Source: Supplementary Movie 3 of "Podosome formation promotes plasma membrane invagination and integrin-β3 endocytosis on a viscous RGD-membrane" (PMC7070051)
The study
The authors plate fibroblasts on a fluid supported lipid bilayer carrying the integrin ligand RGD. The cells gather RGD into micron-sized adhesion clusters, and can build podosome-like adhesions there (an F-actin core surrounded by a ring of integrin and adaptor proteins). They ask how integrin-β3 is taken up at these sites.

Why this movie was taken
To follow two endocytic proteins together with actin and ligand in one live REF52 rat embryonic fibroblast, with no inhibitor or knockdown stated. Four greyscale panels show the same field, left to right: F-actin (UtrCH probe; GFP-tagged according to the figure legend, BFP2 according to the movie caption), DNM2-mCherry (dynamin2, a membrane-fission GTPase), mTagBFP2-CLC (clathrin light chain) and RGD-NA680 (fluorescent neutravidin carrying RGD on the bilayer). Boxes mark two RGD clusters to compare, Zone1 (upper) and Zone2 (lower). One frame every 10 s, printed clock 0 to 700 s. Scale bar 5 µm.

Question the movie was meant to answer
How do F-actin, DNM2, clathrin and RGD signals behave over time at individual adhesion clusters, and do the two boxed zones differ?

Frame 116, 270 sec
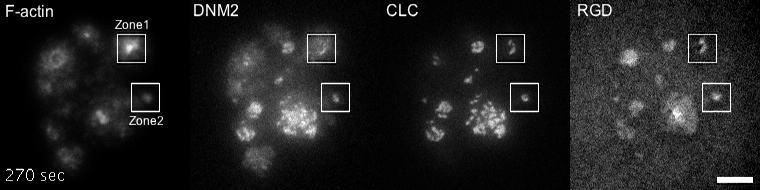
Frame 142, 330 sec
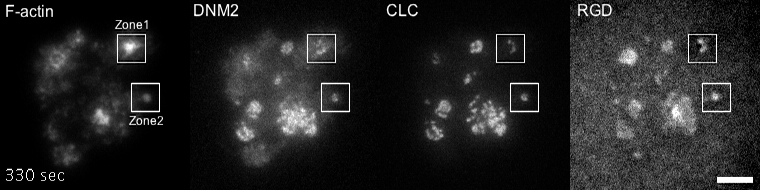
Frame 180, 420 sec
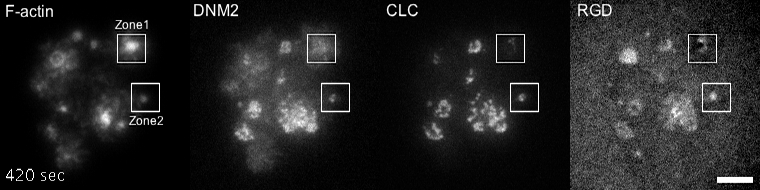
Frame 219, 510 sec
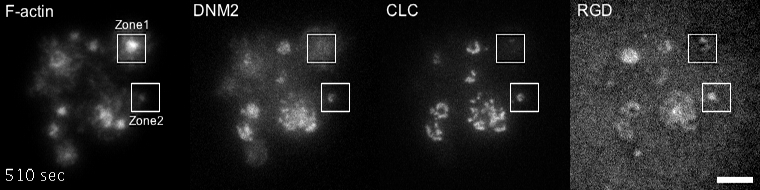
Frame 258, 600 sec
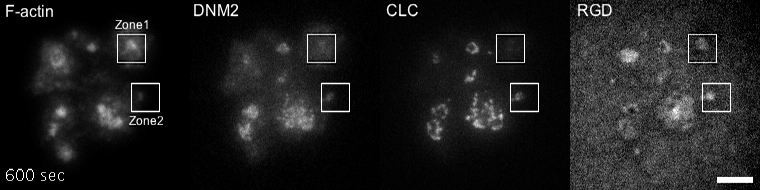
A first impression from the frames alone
DNM2 leaves the clathrin pattern and fills the actin-core position at several adhesions, not only Zone1. Seen: at Zone1, DNM2 follows the clathrin crescent to about 300 s, then spreads over the core by about 400 s as clathrin vanishes. In the lower small adhesion, DNM2 is a hollow ring at 140-270 s and becomes a filled patch by about 480-530 s as F-actin condenses, while clathrin stays peripheral. In the upper small adhesion and the one near Zone1, DNM2 stays filled while clathrin opens into a ring or arc. Known: dynamin occurs in podosome cores of other cells. Inference: DNM2 may be handed from coats to the core, either for clathrin-independent uptake at the core or to organize actin. The repeat at separate times argues against a single global artefact.

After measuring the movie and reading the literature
Dynamin stays over actin cores after clathrin leaves
In five adhesions of one filmed cell, clathrin was cleared from the centre as an actin core formed, while the membrane-cutting protein dynamin2 still covered the centre as well as the rim; only one of the five clearly switched from rim to centre.

No volume marker, z-section or single-label bleed control exists in these files, so the cause of central dynamin2 (DNM2) signal is untested. What follows is mainly about where signal is.

Each RGD cluster first carries clathrin and DNM2 together. When an actin core forms, clathrin and RGD are depleted at its centre. I compared core with ring frame by frame in five adhesions of this one cell. Late in each, DNM2 core/ring is 0.87-1.19 (5 of 5), while clathrin is 0.33-0.50 in four; in Zone1 clathrin vanishes altogether. Non-podosome Zone2 keeps DNM2 and clathrin correlated near 0.9.

The first reader's 'leaves clathrin and fills the core at several adhesions' is too wide. Only Zone1 clearly switches: 0.48 to 1.19, as correlation with clathrin falls from 0.83 to 0.21. The lower adhesion rises from 0.80 to about 1.04 but had touched 1.00 earlier. In the other three DNM2 was central all along. At the upper one it does not rise at core onset (140, 133, 123); clathrin leaves. Near Zone1, DNM2 even remains better correlated with clathrin than with actin. Transfer from coats to core is therefore not shown.

Optics matter. At the upper adhesion, realistic blur plus generous actin bleed falls short by 45-58 grey levels at 390-450 s, so DNM2 there is probably really central. At Zone1 the same model overpredicts, so bleed could explain most of the one clear switch.

Movie 5, with swapped fluorophores, shows BIN1 hollow and DNM2 filled in two podosomes. Across the whole cell, though, BIN1 and DNM2 have nearly equal median core/ring ratios (1.69, 1.73). Movie 6 agrees by eye for one podosome. Dominant-negative K44A looks hollow in one image, so rings can be resolved.

My best reading (inference, about 60%) is a core DNM2 pool beside the ring pool; cytosol or membrane at the core is not excluded.

The paper's text calls DNM2 a ring protein and plots ring intensity, though its kymographs (Figs 4b, 6b) show later central filling without comment. Dynamin throughout invadosome actin cores, with clathrin pits around them, is already stated in PMC3857171. What is left as new is the timing of clathrin loss against DNM2 retention within single adhesions in one cell. Its use is as a caution when DNM2 'ring recruitment' is scored without separating the core. The next test is wild-type, K44A and PRD-deleted DNM2 with a soluble marker, aligned to core onset.

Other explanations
- F-actin bleed into DNM2: about 12% as main cause overall; it may explain most of Zone1's core. Late Zone1 gives DNM2/F 29/161 = 0.18, but the clathrin-poor bottom patch gives 0.27 (26/98 at 690 s), so the ceiling is only approximate, also because channels are bleach-corrected. Bleed of 0.18-0.27 would supply about 32-48 of Zone1's 54-56 levels. It cannot supply the upper adhesion (127/127) or near-Zone1 (92/99). Movie 5 lowest DNM2/F 0.17, median 0.43.
- Blur or out-of-focus ring light: about 12% alone. Needs 2.5-3 px, about 0.35-0.4 µm sigma; RGD, at longer wavelength, is hollow. Contributes in part.
- Cytosolic volume or membrane at the protrusive core: about 35%, overlapping the main reading. BIN1 hollow in 2 Movie 5 podosomes and lower central membrane signal in Movie 4 (widefield) speak weakly against. Not excluded.
- Bleaching, contrast or box artefact: under 5%; ratios are within-frame and boxes are not rescaled.
- Coat-to-core transfer or clathrin-independent uptake at the core: about 7%; 0 of 5 adhesions show transfer directly and 3 of 5 show retention only.

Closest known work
Nearest, opened: PMC3857171, v-Src fibroblasts. Same: it states that dynamin is not restricted to the membrane interface but localized throughout the actin core and cloud (citing earlier work), and that clathrin-coated pits form around invadosomes (Fig. S1A legend). Left as new: the within-adhesion time course of clathrin loss against DNM2 retention during core formation on a fluid RGD bilayer, in one cell.
PMC7070051 (source, opened): same data, described as ring.
Seen in search results only, not opened: PMC4846324 (integrin-β3 clusters on RGD membranes recruit Dab2 and clathrin machinery); PMC9127447 (dynamin 2 and actin bundling in podocytes).

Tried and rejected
- Centroid tracking of adhesions diluted off-centre cores; replaced by actin-contour cores.
- Free unmixing gave actin coefficients of about 0.6-0.8 at the upper adhesion and 0.09-0.28 at Zone1, inconsistent with one constant bleed.
- Absolute time courses as proof of recruitment: rejected, since global DNM2 rises then falls and channels are bleach-corrected.
- Movie 4 membrane as volume control: widefield, not decisive.
- Separate contrast inside boxes: not present.
- 'Transfer at several adhesions': rejected, 1 of 5 clear.
- Field-wide BIN1 versus DNM2 contrast in Movie 5: medians nearly equal, so not used as general evidence.
- Searches found no other live clathrin/dynamin podosome comparison; search covers titles and abstracts only.

